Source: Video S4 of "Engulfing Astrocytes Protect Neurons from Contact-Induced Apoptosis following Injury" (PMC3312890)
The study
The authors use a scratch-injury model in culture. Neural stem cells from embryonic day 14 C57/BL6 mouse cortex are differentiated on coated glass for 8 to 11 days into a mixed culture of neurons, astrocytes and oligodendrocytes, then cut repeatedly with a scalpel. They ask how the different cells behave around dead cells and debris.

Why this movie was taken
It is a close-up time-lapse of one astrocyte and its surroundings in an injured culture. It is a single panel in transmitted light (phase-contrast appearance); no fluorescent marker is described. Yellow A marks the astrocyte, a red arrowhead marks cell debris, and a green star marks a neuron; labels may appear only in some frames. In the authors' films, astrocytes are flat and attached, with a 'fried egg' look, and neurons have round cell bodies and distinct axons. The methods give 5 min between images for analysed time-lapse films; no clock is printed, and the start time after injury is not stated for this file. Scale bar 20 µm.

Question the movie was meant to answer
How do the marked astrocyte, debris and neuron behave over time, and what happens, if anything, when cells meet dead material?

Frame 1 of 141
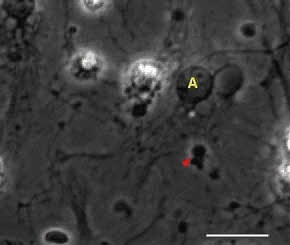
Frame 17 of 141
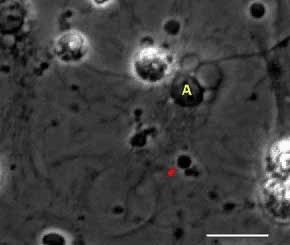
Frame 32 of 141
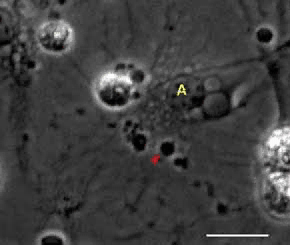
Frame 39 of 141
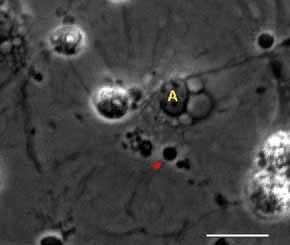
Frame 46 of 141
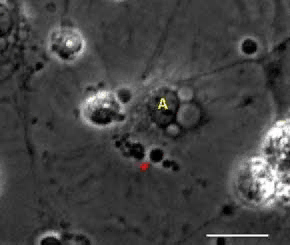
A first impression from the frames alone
The astrocyte keeps its vacuoles on the side of the nucleus away from the refractile body, even as the whole axis rotates. Seen: in nearly every sampled frame the order is body, granular cytoplasm, nucleus, large disc. The body-to-nucleus-to-disc angle stays about 135-180 degrees by eye. It holds when the body is beside the nucleus (1-61), above it (69), below and to one side (77-81) and below it (117-141). The notes describe the discs swinging round the nucleus but not that they track the body. Inference: either a chain under tension aligns passively, or the corpse polarises the cell, with motile granules and the contractile front facing it and fluid compartments at the rear. Captured debris could then be routed along this axis.

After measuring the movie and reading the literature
Astrocyte vacuole stays loosely opposite a dead cell
In one filmed astrocyte a large vacuole stayed roughly on the far side of the nucleus from a dead cell, but it often swung by itself, so the film does not show that the dead cell sets the cell's direction.

The tests that matter most come first. The claim needs vacuolated astrocytes with and without a corpse, and organelle markers; neither exists here, and none of the 4 other movies opened could be used. The claim also needs the vacuole to follow the corpse, and that test came out against close following.

The film shows one astrocyte with a large pale disc, probably a fluid vacuole, against its nucleus, and a refractile dead cell on another side. In 66 of 66 marked frames the corpse-nucleus-vacuole angle was at least 114 degrees; in the regular series of 35 the median was 157 and 27 were at least 135. The authors' own label as nucleus gives the same. So the opposition is real, but looser than reported: frames 9-21, 63 and most of 87-97 fall to 114-136.

If the vacuole tracked the corpse, their relative angle should vary less than either direction alone. It does not (35 degrees against 33 and 36), and up to frame 113 mismatched times align as well as true ones (p=0.69; whole film p=0.09). The method would detect a follower with 25 degrees of noise, and a fixed image point is as well opposed as the corpse. Of six large vacuole swings, four occurred with the corpse direction nearly still and two were shared.

Some results go the other way. None of 34 time shifts kept the angle above 114 throughout, and two independent random walks did so in 0.6% of runs; a vacuole hovering about a fixed direction did so in 4.3%. That statistic was chosen afterwards. The vacuole tends to turn back towards opposition, but no more than 15% of shifted pairings do. Loose coupling therefore stays open.

I favour passive opposition in a crowded cell: the nucleus in the middle, vacuole and corpse on different flanks, and a late reshaping that turns both. That cause is inferred. Corpse-driven polarity is less likely. In the single debris capture, material entered a bright vesicle beside the vacuole at frames 100-102, 73 degrees from the corpse and 53 from the vacuole, and later lay 129-150 degrees from the corpse. The vacuole flank was an uptake site, not a passive rear.

The paper calls this cell highly vacuolized and Figure 3B shows the row without comment; Figures 1, 2 and 4-8 do not measure it. The nearest idea in print is centrosome targeting in engulfing microglia. What remains new is a loose arrangement in one cell.

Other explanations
1. No coupling: coincidental starting layout, slow movements and one shared late reshaping (about 20%). For: no association in frames 1-113 (p=0.69), fixed point equally opposed, 4 of 6 swings unshared. Against: floor of 114 deg in 0 of 34 shifts and 0.6% of random walks.
2. Corpse polarises the astrocyte, granular front and vacuolar rear (about 10%). For: wide angle; granules between nucleus and corpse; the disc rather than the body tends to correct misalignment (r=-0.38 against -0.06). Against: a 25-deg follower would be detected and is not seen; no body-first lag, though 4-frame sampling is coarse; the marked debris enters a bright vesicle beside the disc at 100-102, on a flank 73 deg from the corpse and 53 from the disc, and later lies 129-150 deg from the corpse and 53-57 from the disc. So uptake was not at the corpse-facing pole, in the one capture seen. Needed centrosome, Golgi and lysosome markers and corpse-free cells cannot be had from this material.
3. Marking or display artefact (about 5%). For: one unblinded marker; nucleus dark or label-covered in 117-125. Against: label A gives the same result, circle fit agrees, and within-frame angles are immune to stage jumps.

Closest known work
PMC3312890 (opened, passages and Figures 1-8): same cell and film; vacuolized astrocytes collect corpses and debris; the arrangement is visible in Figure 3B but not described or measured.
PMC9674339 (opened: abstract, introduction, early results), nearest in idea: zebrafish microglia move the centrosome into the branch that engulfs. Same: internal axis and a dead cell. Different: cell, organelle, marker, and movement shown to predict uptake.
PMC13117700 (opened, abstract and passages): macrophages on opsonised needles gain transient whole-cell polarity. Same general kind; no vacuole-nucleus-corpse geometry in the passages read.
PMC10276914 (search result only): human astrocytes engulf but incompletely degrade dead neurons.
Left as new: only the loose vacuole-nucleus-corpse opposition in this one cell.

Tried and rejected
Simple permutation over 35 frames (p=0.002) rejected as main evidence: neighbouring frames are not independent. Lag test uninformative at 4-frame steps; all 141 frames were not marked. Automatic tracking of the upper-left corpse as a landmark jumped to the main body in early frames, so those figures are not used. Red-arrow debris as landmark gives median 105 deg, so not every object lies opposite the disc. My first verdict that the finding was simply not real was withdrawn: the added null models leave loose coupling open.

